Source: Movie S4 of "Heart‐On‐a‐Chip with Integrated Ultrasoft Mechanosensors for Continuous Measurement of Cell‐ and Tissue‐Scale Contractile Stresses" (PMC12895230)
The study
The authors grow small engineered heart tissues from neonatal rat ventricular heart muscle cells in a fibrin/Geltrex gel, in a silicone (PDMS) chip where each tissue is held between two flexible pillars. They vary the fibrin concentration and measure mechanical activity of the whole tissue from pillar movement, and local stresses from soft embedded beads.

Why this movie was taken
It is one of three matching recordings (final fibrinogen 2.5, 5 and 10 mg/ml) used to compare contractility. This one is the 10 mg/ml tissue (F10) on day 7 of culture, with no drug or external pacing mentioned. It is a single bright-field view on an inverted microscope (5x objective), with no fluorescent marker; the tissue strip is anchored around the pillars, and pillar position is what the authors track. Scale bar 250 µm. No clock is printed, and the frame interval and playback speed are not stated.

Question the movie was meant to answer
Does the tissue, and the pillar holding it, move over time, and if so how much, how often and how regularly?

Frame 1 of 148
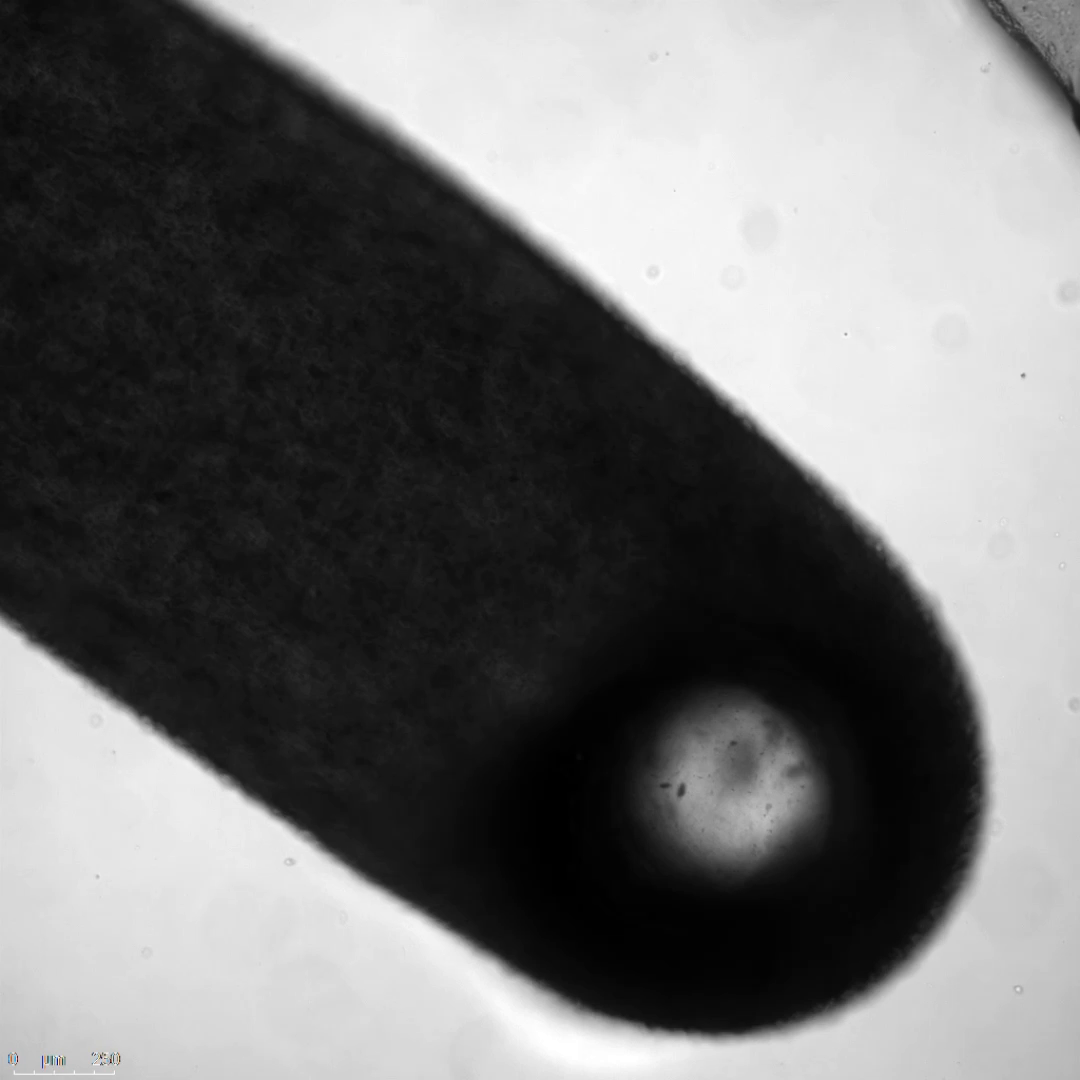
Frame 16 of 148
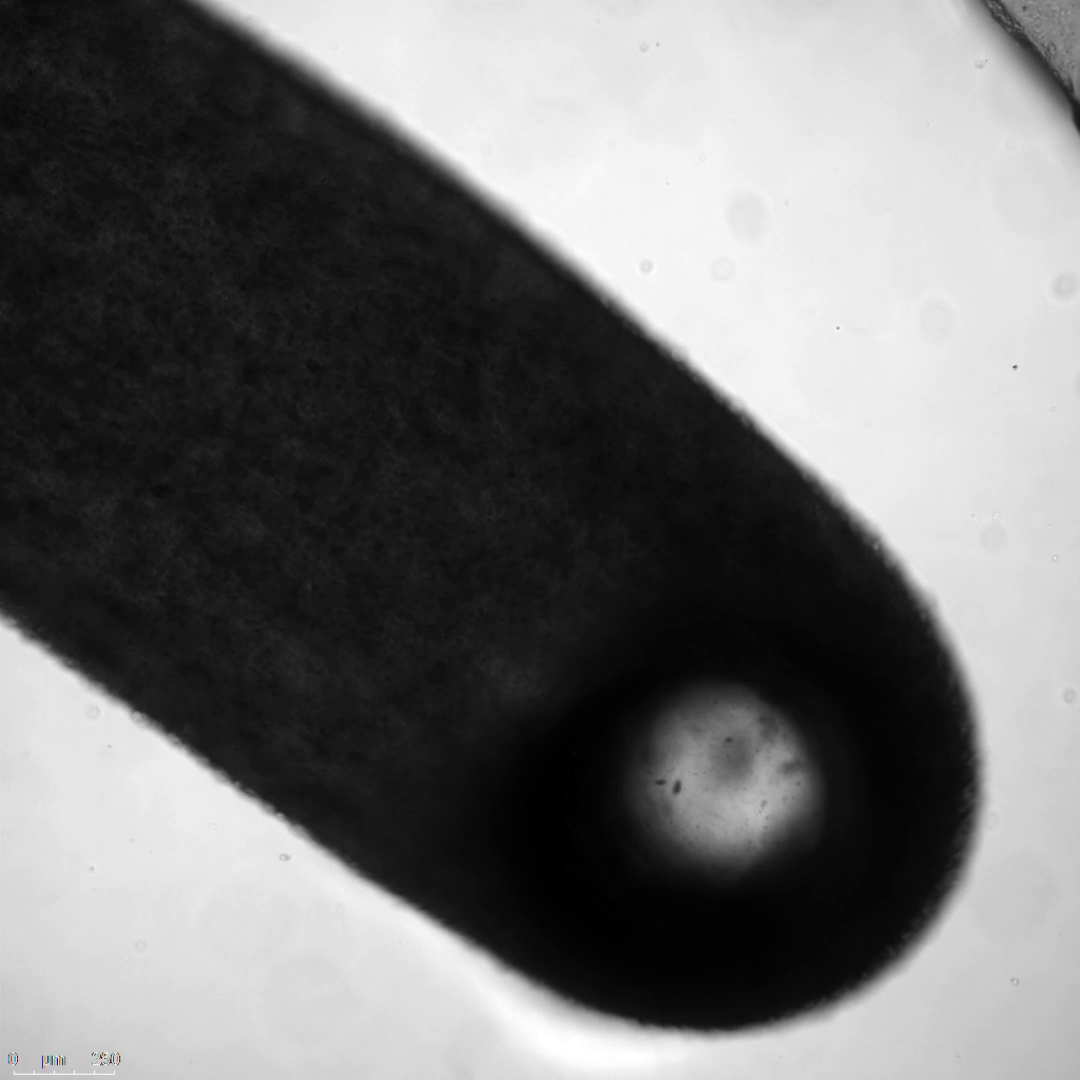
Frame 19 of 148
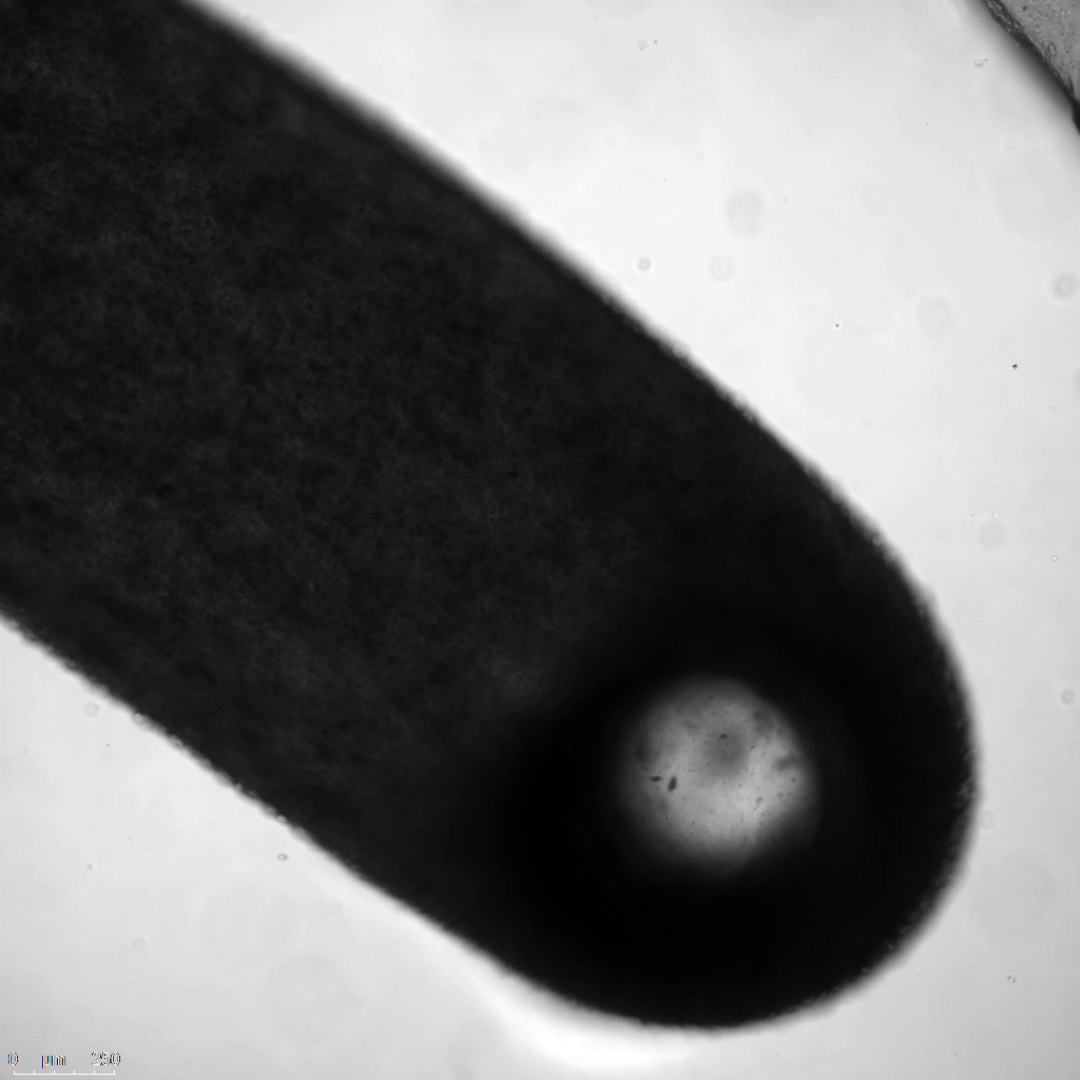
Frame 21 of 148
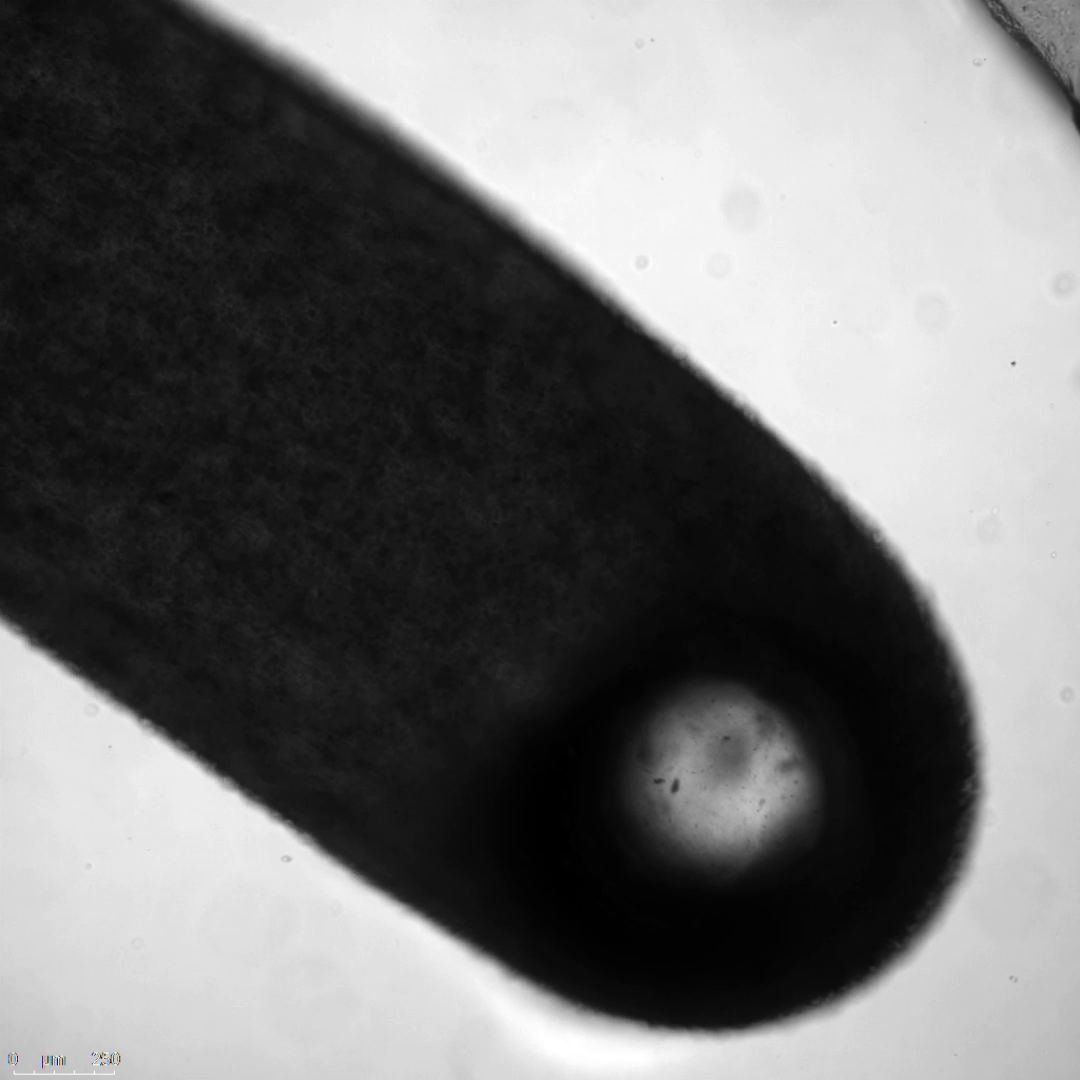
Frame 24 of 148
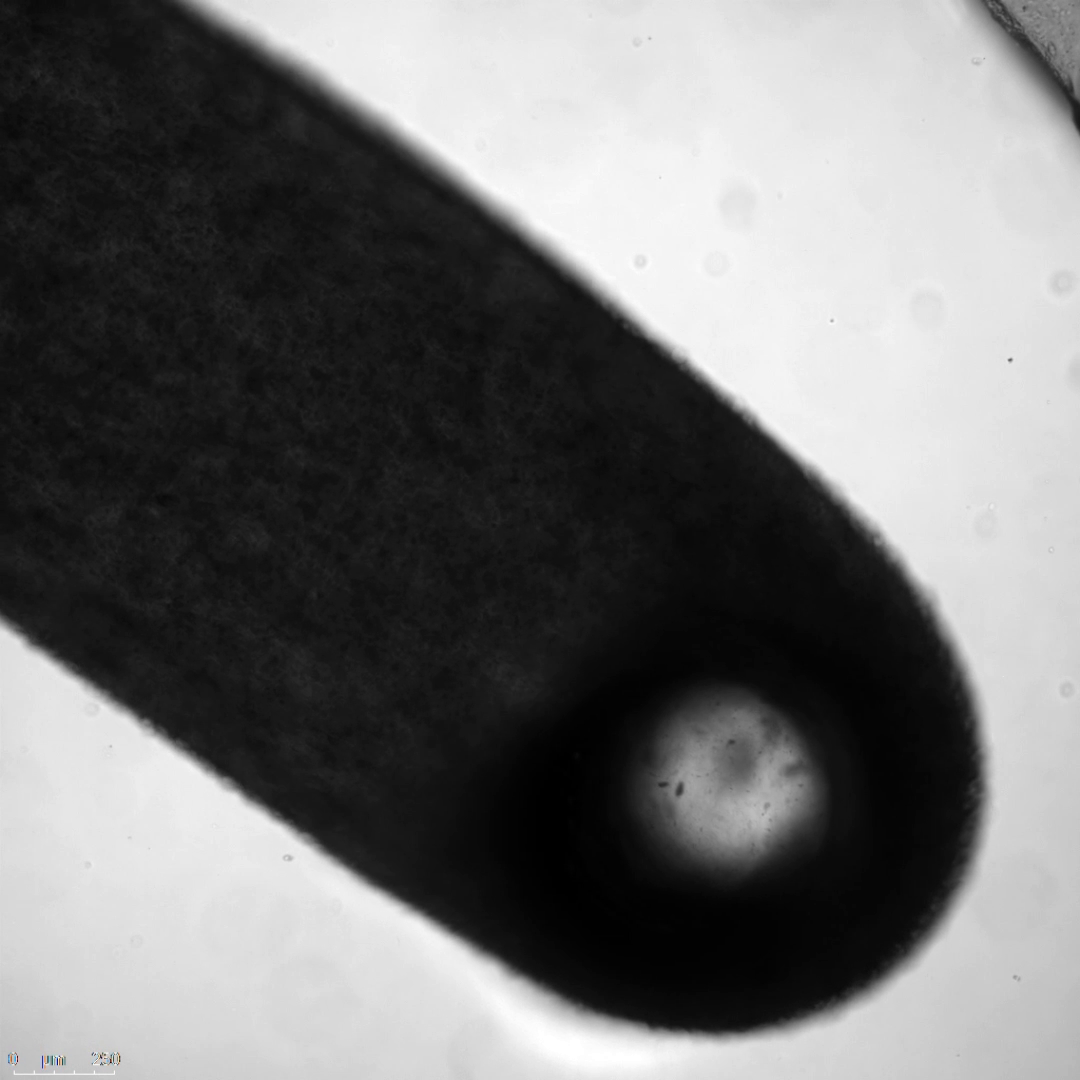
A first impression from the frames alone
Beat spacing fits multiples of one short interval, as if a faster hidden pacemaker were captured 1:1 once, then 2:1, then not at all. Seen in frames: the recorded peaks near frames 19, 31, 54 and 77 are about 12, 23 and 23 frames apart, close to 1:2:2 of a unit near 11.6 frames. Extending the opening creep backward puts an unseen beat about 24 frames before the first visible one, again about two units. My earlier notes give about 12 frames as the steady interval in the matching 2.5 and 5 mg/ml recordings, though their playback speeds may differ. Established: partial block between a pacemaking site and the muscle it drives produces intervals that are whole multiples of the source interval, and can progress to complete block. Inference: the 'early' second beat may be the normal one and the 'regular' 22-23 frame intervals may be missed beats, with the final silence as complete block. This reverses the notes' reading of a slow pacemaker plus one premature beat. Only three intervals are available, onset times fit less exactly than peaks, and the fit could be chance.

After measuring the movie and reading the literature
Uneven heartbeats, but no proven hidden fast pacemaker
A lab-grown strip of rat heart muscle in dense gel gave one early beat and then a long silence; its beat spacing is only roughly one-to-two-to-two, and a hidden faster pacemaker losing its grip on the muscle left no visible trace, though this short clip cannot rule it out.

The hidden-pacemaker reading could not be tested directly: there is no voltage signal, no long recording and no stated time base, and part of the strip is out of view. Both tests that could be run came out against it.

What is seen: this one strip contracts four times with nearly equal force, the second time early, then stays still. Every fifth file frame is a repeat. With repeats removed, the three intervals are 9.9, 17.5 and 18.9 real frames, at the pillar and across about 45 tissue patches. The opening relaxation implies one earlier beat, 18.8-18.9 frames before. The ratio is near 1:2:2, but one long interval is 12% short of double. A single unit fits this well by chance 17% of the time, or 5% with the inferred interval.

First test: other F10 data should show whole multiples. The six intervals of the F10 calcium movie do not, beyond chance; nor do the four in the published F10 trace. Second test: missed beats should leave local activity. Of two testable times soon after beat 4, both are flat, at about 2% of a beat's signal. A later change close to a third projected time is the whole field moving. Between beats the projected times fall on relaxation tails, so the test is weak there; two edge patches keep an unexplained offset. In the calcium movie three regions fire together in 7 of 7 events and none fires alone. The top-right leads in 2 of 7 and the bottom-left in 5 of 7, suggesting a start site that varies, though some lags are under a frame.

For the idea: the short interval is near the F5 interval if time bases match, the shortest calcium interval is near F5's too, F10 tissues beat about half as fast as F5, and the activation order is similar in all four beats. I put it at 12%.

The simpler account, inferred, is unstable pacing: a slow rhythm, one early beat that resets it, then a pause (65%). It rests on one early beat and one pause, and the cause is untested. The source paper already reports slower, less regular F10 beating. Bursts with silences are known in rat engineered heart tissue (PMC4160570), and pauses with several activation sites in neonatal rat monolayers (PMC4452796). Only this clip's interval measurements are new.

Small bumps about 1 s apart in Figures 4B and 5F should not be taken as blocked beats without checking: the control movie's pillar shows none at the times examined.

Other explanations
1. First reader: hidden faster pacemaker, 1:1, then 2:1, then complete exit block. About 12%. Tests it needs: whole multiples in other F10 data (run; came out against in S6, best misfit 0.15-0.20 cycles, p=0.18-0.63, and Fig 4B, p=0.27); local activity at missed times (run; absent at 2 of 2 testable times in view); voltage or whole-strip calcium (cannot be run). For: unit 9.2-9.3, and the short interval 9.75-9.9 lies near F5's 10.06 if time bases match; S6's shortest interval 7.2-7.6 lies near the F5 calcium interval 7.9; F10 group rate is about half F2.5/F5; constant activation order in S4. Missed times between beats fall on relaxation tails.
2. Burst-and-pause automaticity, a run then silence. About 15%. Known in rat EHT (PMC4160570). Against: the run is slow and uneven, and only one pause is seen.
3. Re-entry or triggered beat with no slow-clock reset. About 5%. Beat 2 starts before beat 1 has fully relaxed (pillar still 1.65 px out). No voltage data.
4. Timing artefact. About 3%. Duplicates distort the ratio but did not create the early beat.

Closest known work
Nearest: PMC12895230 (source, opened in parts): same tissue type and recordings; irregular, half-rate F10 beating. Left as new: only the interval measurement of this clip; the block reading is untested.
PMC4160570 (opened, passages): rat EHTs without test drug (50 nM epinephrine) alternate 8-10 s bursts with 30-40 s silence. Same: run then silence. Differs: 4.4-4.6 Hz in bursts, no 1:2 spacing reported in passages read.
PMC4452796 (opened, passages): neonatal rat monolayers on PDMS have unstable intervals, pauses over 3 s and, in an example, three activation sites in 30 s; lower connexin-43. Same: instability, pauses, several sites. Differs: 2D, 48 h; no whole-multiple test in passages read.
PMC6864514 (opened by word search, no passage matched; abstract seen): pacemaker source-sink mismatch, related idea only.
PMC8178324, PMC5684290 (abstracts only): synchronisation of beating cells.

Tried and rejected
Raw-frame timing (duplicates). The change at real frame 95-96, close to a projected missed time (95.4): rejected as a field shift because edges and corner move together. Two of four checked patches, both by the right tissue edge (610,720 and 610,830), stayed 1-3.5 px displaced after beats 2 and 3 and fell to zero after beat 4: flat plateaus, not twitches, but unexplained and the one local anomaly between beats. S6 between beats: only single-cell-sized spots (frames 45-52, 76-90). S8 tissue patches between beats: one patch reached 0.49 px at frames 95-96 against a 3.1 px beat, not seen in the other three patches or the pillar; not pursued. A check returned nothing and a check failed; rerun as 25, 26, 34.

